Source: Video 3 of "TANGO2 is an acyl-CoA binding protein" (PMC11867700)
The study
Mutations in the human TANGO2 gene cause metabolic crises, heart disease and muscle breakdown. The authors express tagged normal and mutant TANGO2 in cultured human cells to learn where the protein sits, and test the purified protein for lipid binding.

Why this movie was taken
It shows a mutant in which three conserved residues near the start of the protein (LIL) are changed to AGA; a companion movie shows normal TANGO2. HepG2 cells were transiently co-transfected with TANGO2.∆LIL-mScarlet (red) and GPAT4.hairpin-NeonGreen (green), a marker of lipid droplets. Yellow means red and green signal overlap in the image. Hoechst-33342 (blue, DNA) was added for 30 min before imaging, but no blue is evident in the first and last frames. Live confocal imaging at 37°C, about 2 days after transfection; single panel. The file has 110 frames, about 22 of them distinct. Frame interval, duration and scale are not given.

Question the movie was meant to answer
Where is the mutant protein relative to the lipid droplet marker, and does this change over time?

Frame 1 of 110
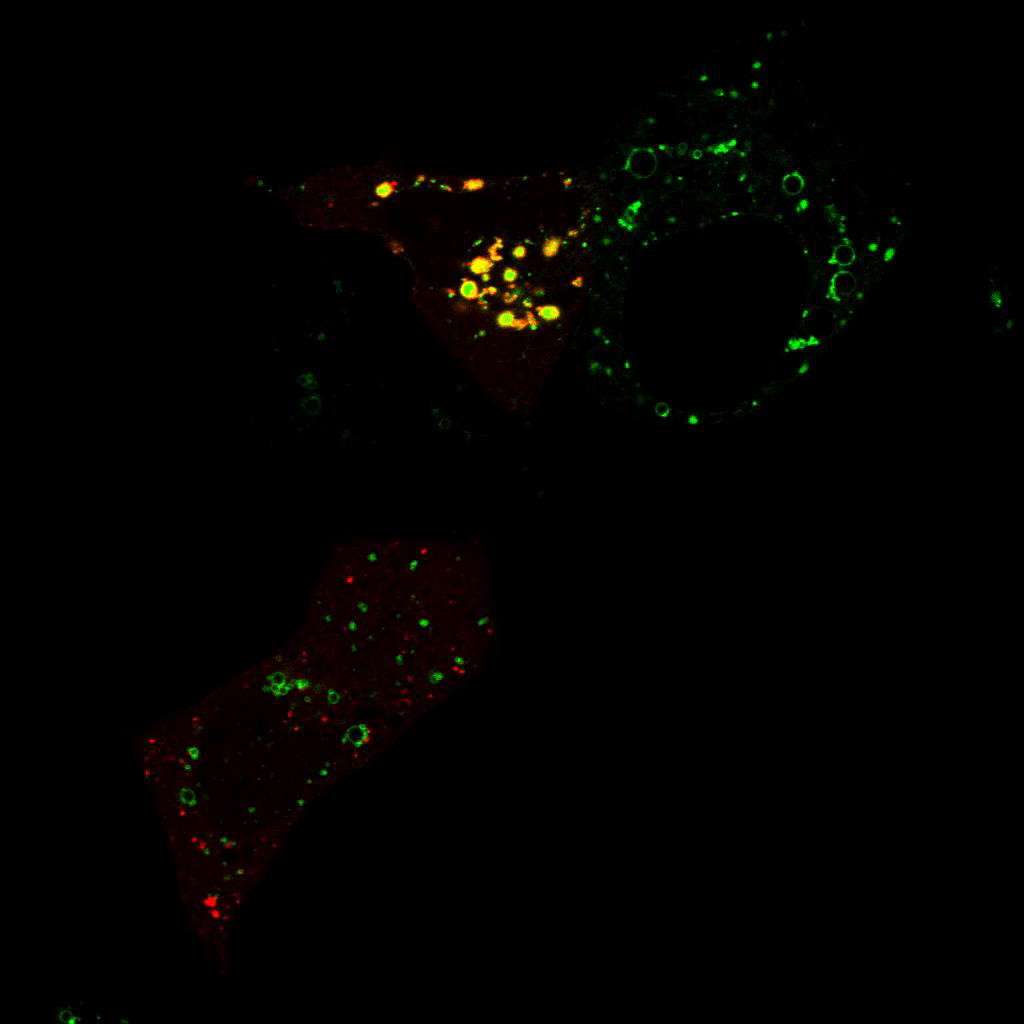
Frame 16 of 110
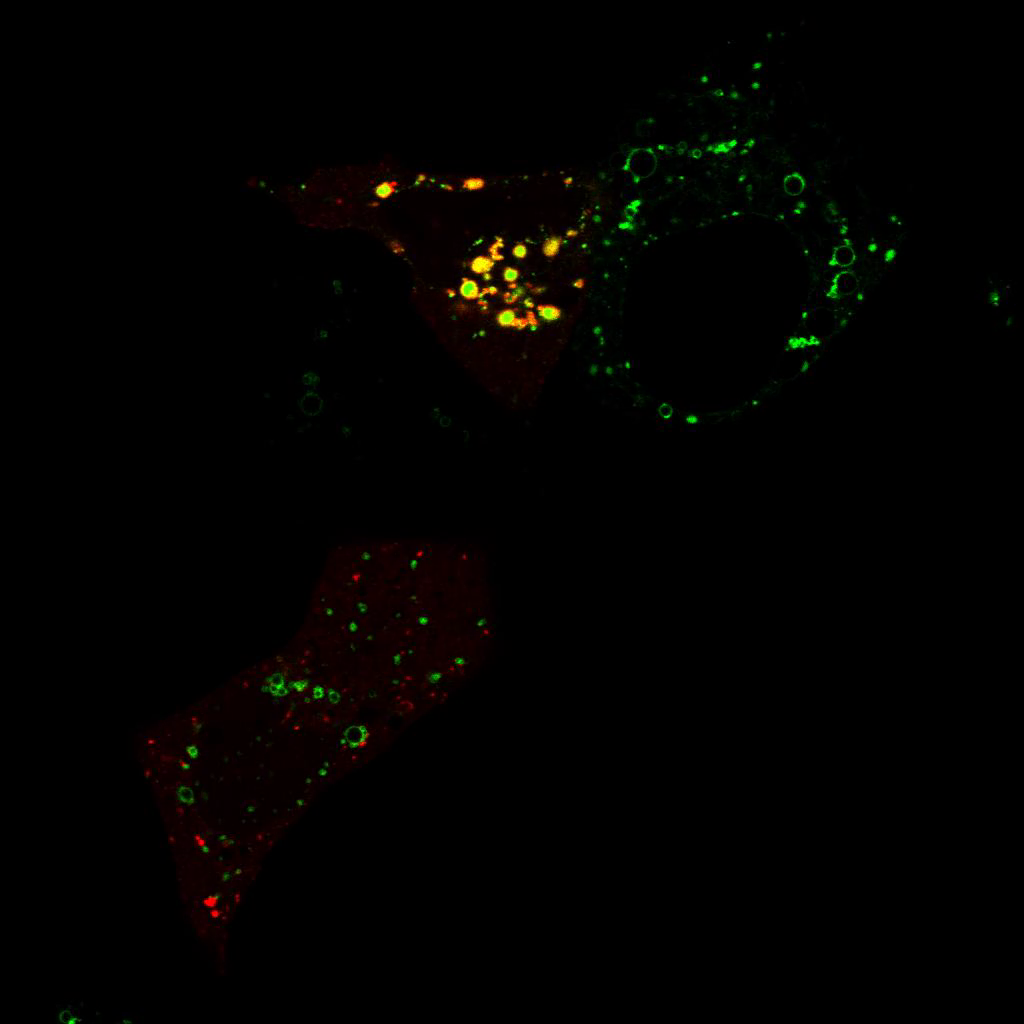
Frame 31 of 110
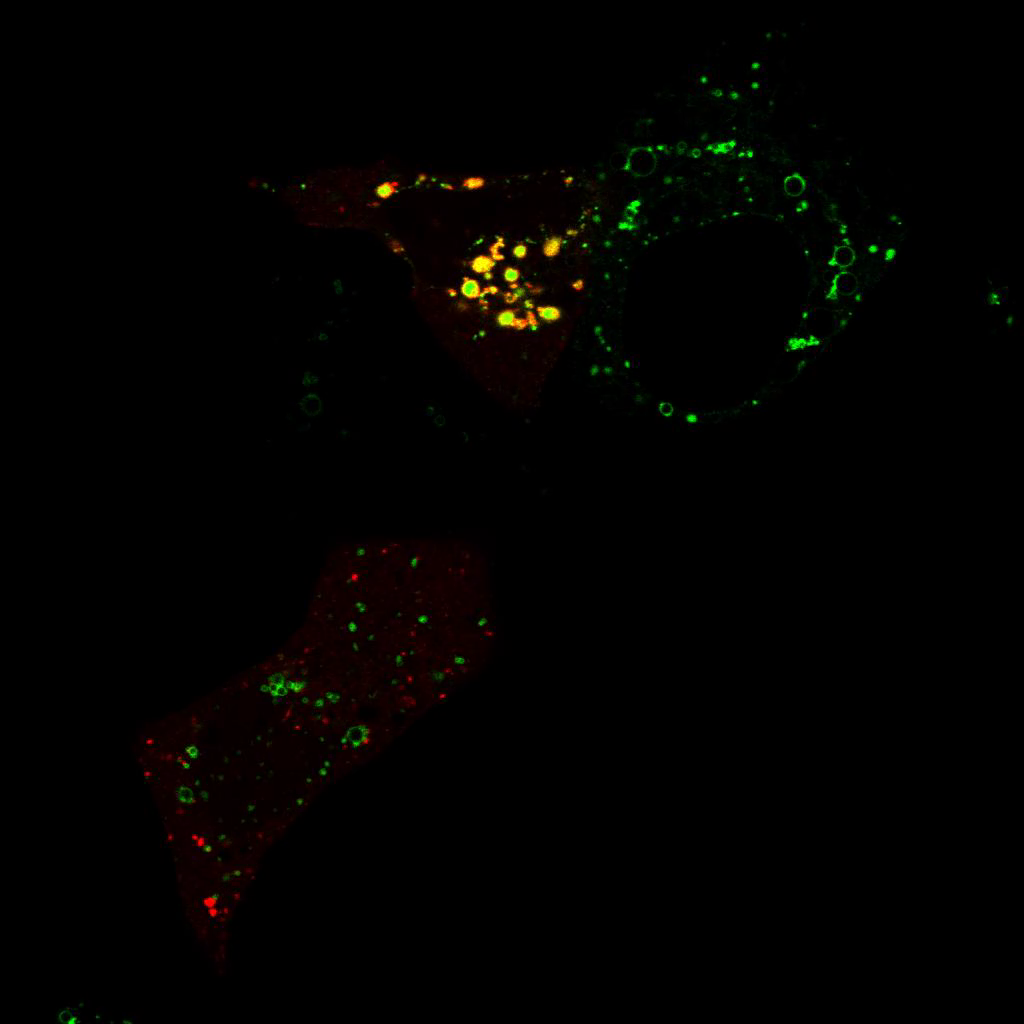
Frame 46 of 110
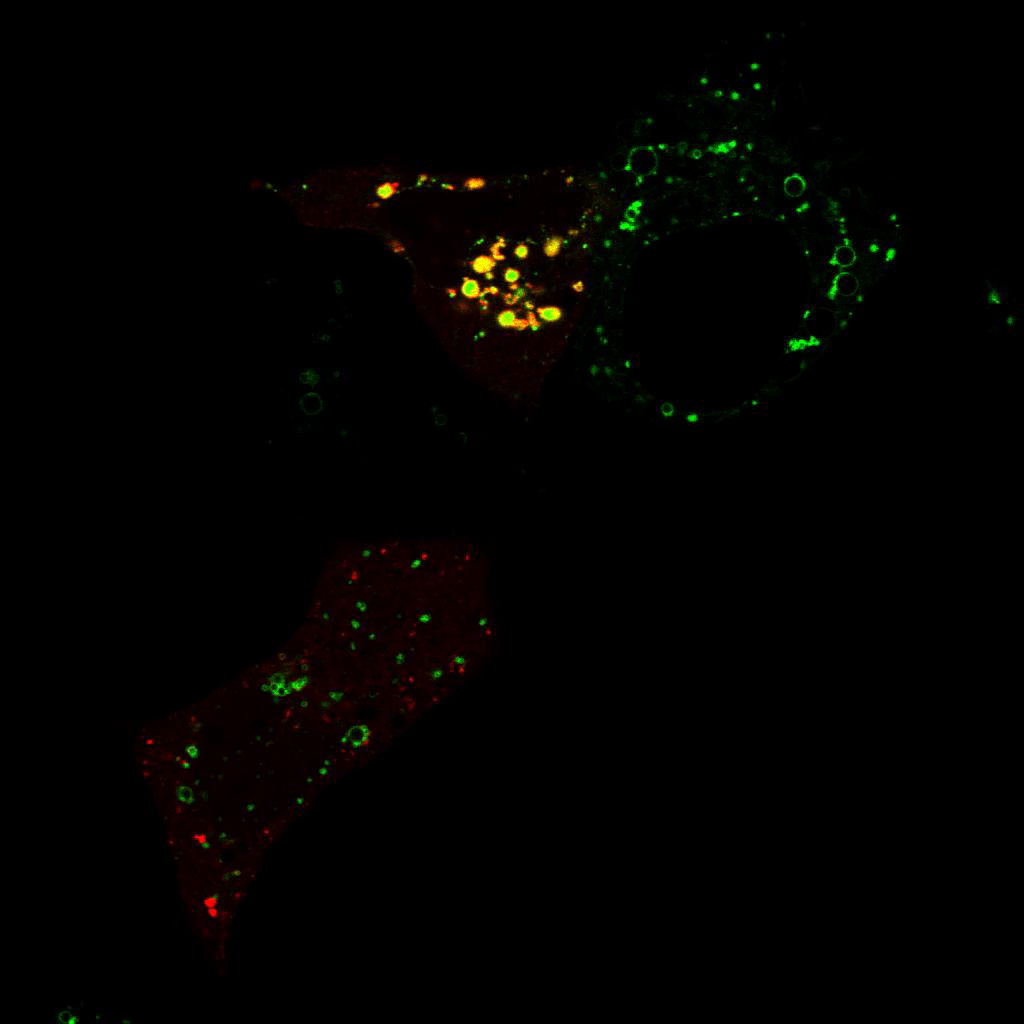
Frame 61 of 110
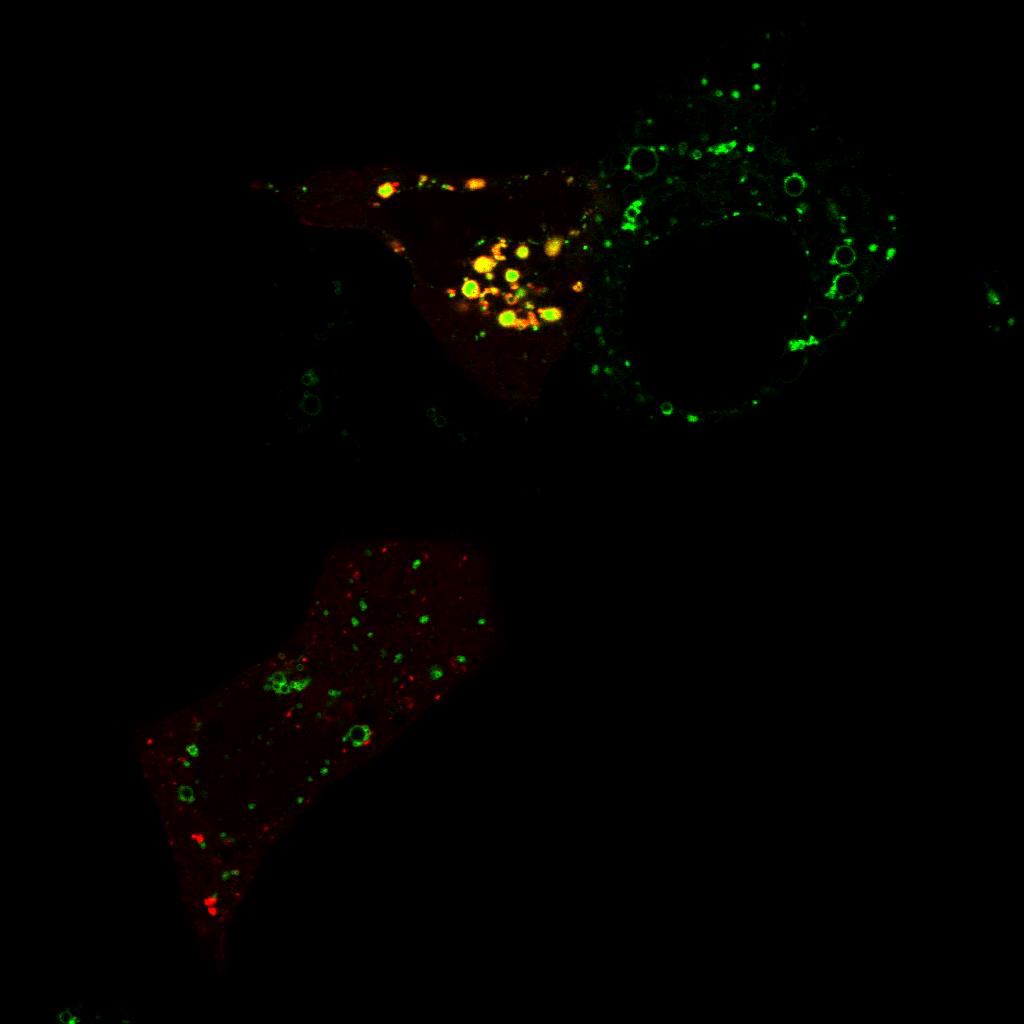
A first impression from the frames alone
Filled GPAT4 bodies carry an outer mutant-rich rim, suggesting the mutant wraps or accumulates around a marker-dense core. Seen: several large bodies have a GPAT4-rich centre and a mutant-rich margin from start to end. Known: a monolayer hairpin marker should outline a large droplet as a ring with an unlabelled core, as it does in the adjacent cell without visible mutant. Inference: the bodies may be marker-dense membrane aggregates, degradative compartments holding droplet material, or droplets whose saturated marker hides the core. In each case the mutant would collect outside or around the marker. The background describes no such layered compartment. Saturation or channel misregistration could exaggerate the layering.

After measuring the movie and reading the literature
Mutant protein rims marker-packed blobs in one cell
In one of two mutant-expressing liver cells, four of eight blobs packed with a lipid-droplet marker steadily carry a brighter rim of mutant TANGO2; the mutant is probably also inside them, and similar marker-packed blobs form in a cell with no visible TANGO2.

The rim is real in the images but narrow in reach: 4 of 8 bodies, in 1 of 2 mutant co-expressing cells. In those four (A, B, D, E) red is lower in the centre than at the margin, with core-to-rim ratios of 0.44-0.65 averaged over 22 frames and a rim in a mean of 7-8 of 8 sectors. Two more show it unsteadily, G lacks it, and F is too red-saturated to judge. An automatic census agrees in scale, with 3.5 of 6.6 bodies per frame rimmed in this cell; in the second mutant cell it finds 0 of 7.5, all with little red.

The deciding tests could not be run: unclipped z-stacks, a lipid dye or lysosome label on these bodies, and wild-type protein beside filled bodies.

Could the display make the rim? Green cores are clipped. But clipping a green ring identical to the red one would give equal green wherever red is equal; instead green is about 250 inside and 63-92 outside. A simulated in-focus overexposed shell makes green wider than red; here it is 0.3-1.0 px narrower. Channels register within 0.2 px and green-only bodies leak almost no red. Green imaged well off the red plane could still look filled. Hollow rings of similar radius in the field argue against a uniform offset, but not body by body.

The interpretation needs trimming. The mutant is probably also inside: hollow rings here fall to 0-0.13 in the centre, while red stays at 0.44-0.65. And filling does not need the mutant: Video 2 has a cell without visible TANGO2 full of solid marker bodies. That marker level causes filling is my inference. Wild-type co-expressing cells there have no filled, red-bearing bodies, so whether wild type would rim them is unknown. Video 1 has no droplet marker.

The paper already places this mutant at the droplet periphery. Fig. S1d shows Bodipy cores with a mutant-rich margin. Fig. 2g shows solid marker bodies, some with white centre and green edge, the reverse order. Fig. 2c shows solid mutant bodies mostly lacking Bodipy. Source Data F2 adds only wider fields and blots. The text I read does not mention filled marker bodies. Papers read offer analogues only.

My reading, about 55% likely: in this cell the mutant is enriched on the outside of marker-dense bodies. That is a small refinement of the published claim, from one cell. No new compartment is established, and cause and mechanism are untested.

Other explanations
1. Ordinary droplets with both proteins on the surface, green overexposed into a disc: 25%. FOR: green clipped; focal offset approaching the droplet radius can make green narrower than red, and this was not excluded. AGAINST: equal-red test, which assumes the same blur and focus in both channels; in-focus simulation gives green wider than red (body A 8.9-10.8 against 7.8-8.4 px), measured narrower (8.7 against 9.6); hollow rings of similar radius elsewhere argue against a uniform offset.
2. Degradative compartments holding marker: 8%. FOR: compact cluster and red-rich appendages are compatible. AGAINST: strong green unexpected in an acidic lumen (eGFP in PMC13137028; inferred for NeonGreen). Not tested by any label.
3. Mutant inclusion bodies with marker trapped inside: 10%. FOR: Fig. 2c shows large solid mutant bodies mostly lacking Bodipy, with droplets outside. AGAINST: in the movie the mutant is lowest in the centre.
4. Lateral misregistration, bleed-through or codec colour error: under 2%. AGAINST: sub-0.2 px shift, rims around most sectors, near-zero red in green-only bodies, body F decoding as R 250/G 250.

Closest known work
Nearest: PMC11867700 (source; opened at passages, figures viewed): same mutant and marker, reports the mutant at the droplet periphery. Left as new: only that in one cell the rim surrounds marker-filled bodies whose core also holds mutant.
PMC10042531 (opened at search passages): wild-type TANGO2 with GPAT4 hairpin in HepG2, mitochondrial TANGO2 near droplets; no mutant rim in those passages.
PMC8430881 (opened at search passages): overexpressed HMG-CoA reductase membrane domain with GFP makes dense stacked ER bodies in plants; same broad kind, different protein and organism.
PMC13137028 (opened at search passages): GPAT4-hairpin reporter reaches lysosomes, eGFP quenched there; bears on rival 2.
PMC13278972 (opened at search passages): GPAT4 hairpin accumulates on the droplet surface; no filled bodies in those passages.
PMC8478909 (search opening only): ANKRD22, hairpin-like droplet protein.

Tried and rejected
Channel offset (under 0.2 px in the cluster; the lower-cell registration of -0.5 px in y, r 0.25, was not used because red and green mark different objects there). Bleed-through and codec colour error. In-focus clipping of an identical ring; a large focal offset was NOT rejected. Change over time (none clear in A, D, E). A mutant-specific cause of filling (not supported). Search for the rim in the second mutant cell and in Video 2 (none), though bodies there hold little red, so this limits generality more than it refutes the rim. Opposite layering by census: 0 green-rimmed in the movie, unlike Fig. 2g. Two ring searches, (312,321) and (312,411), found no usable ring. First Rmax figures in a check were NaN from an empty r=0 bin, recomputed in a check.

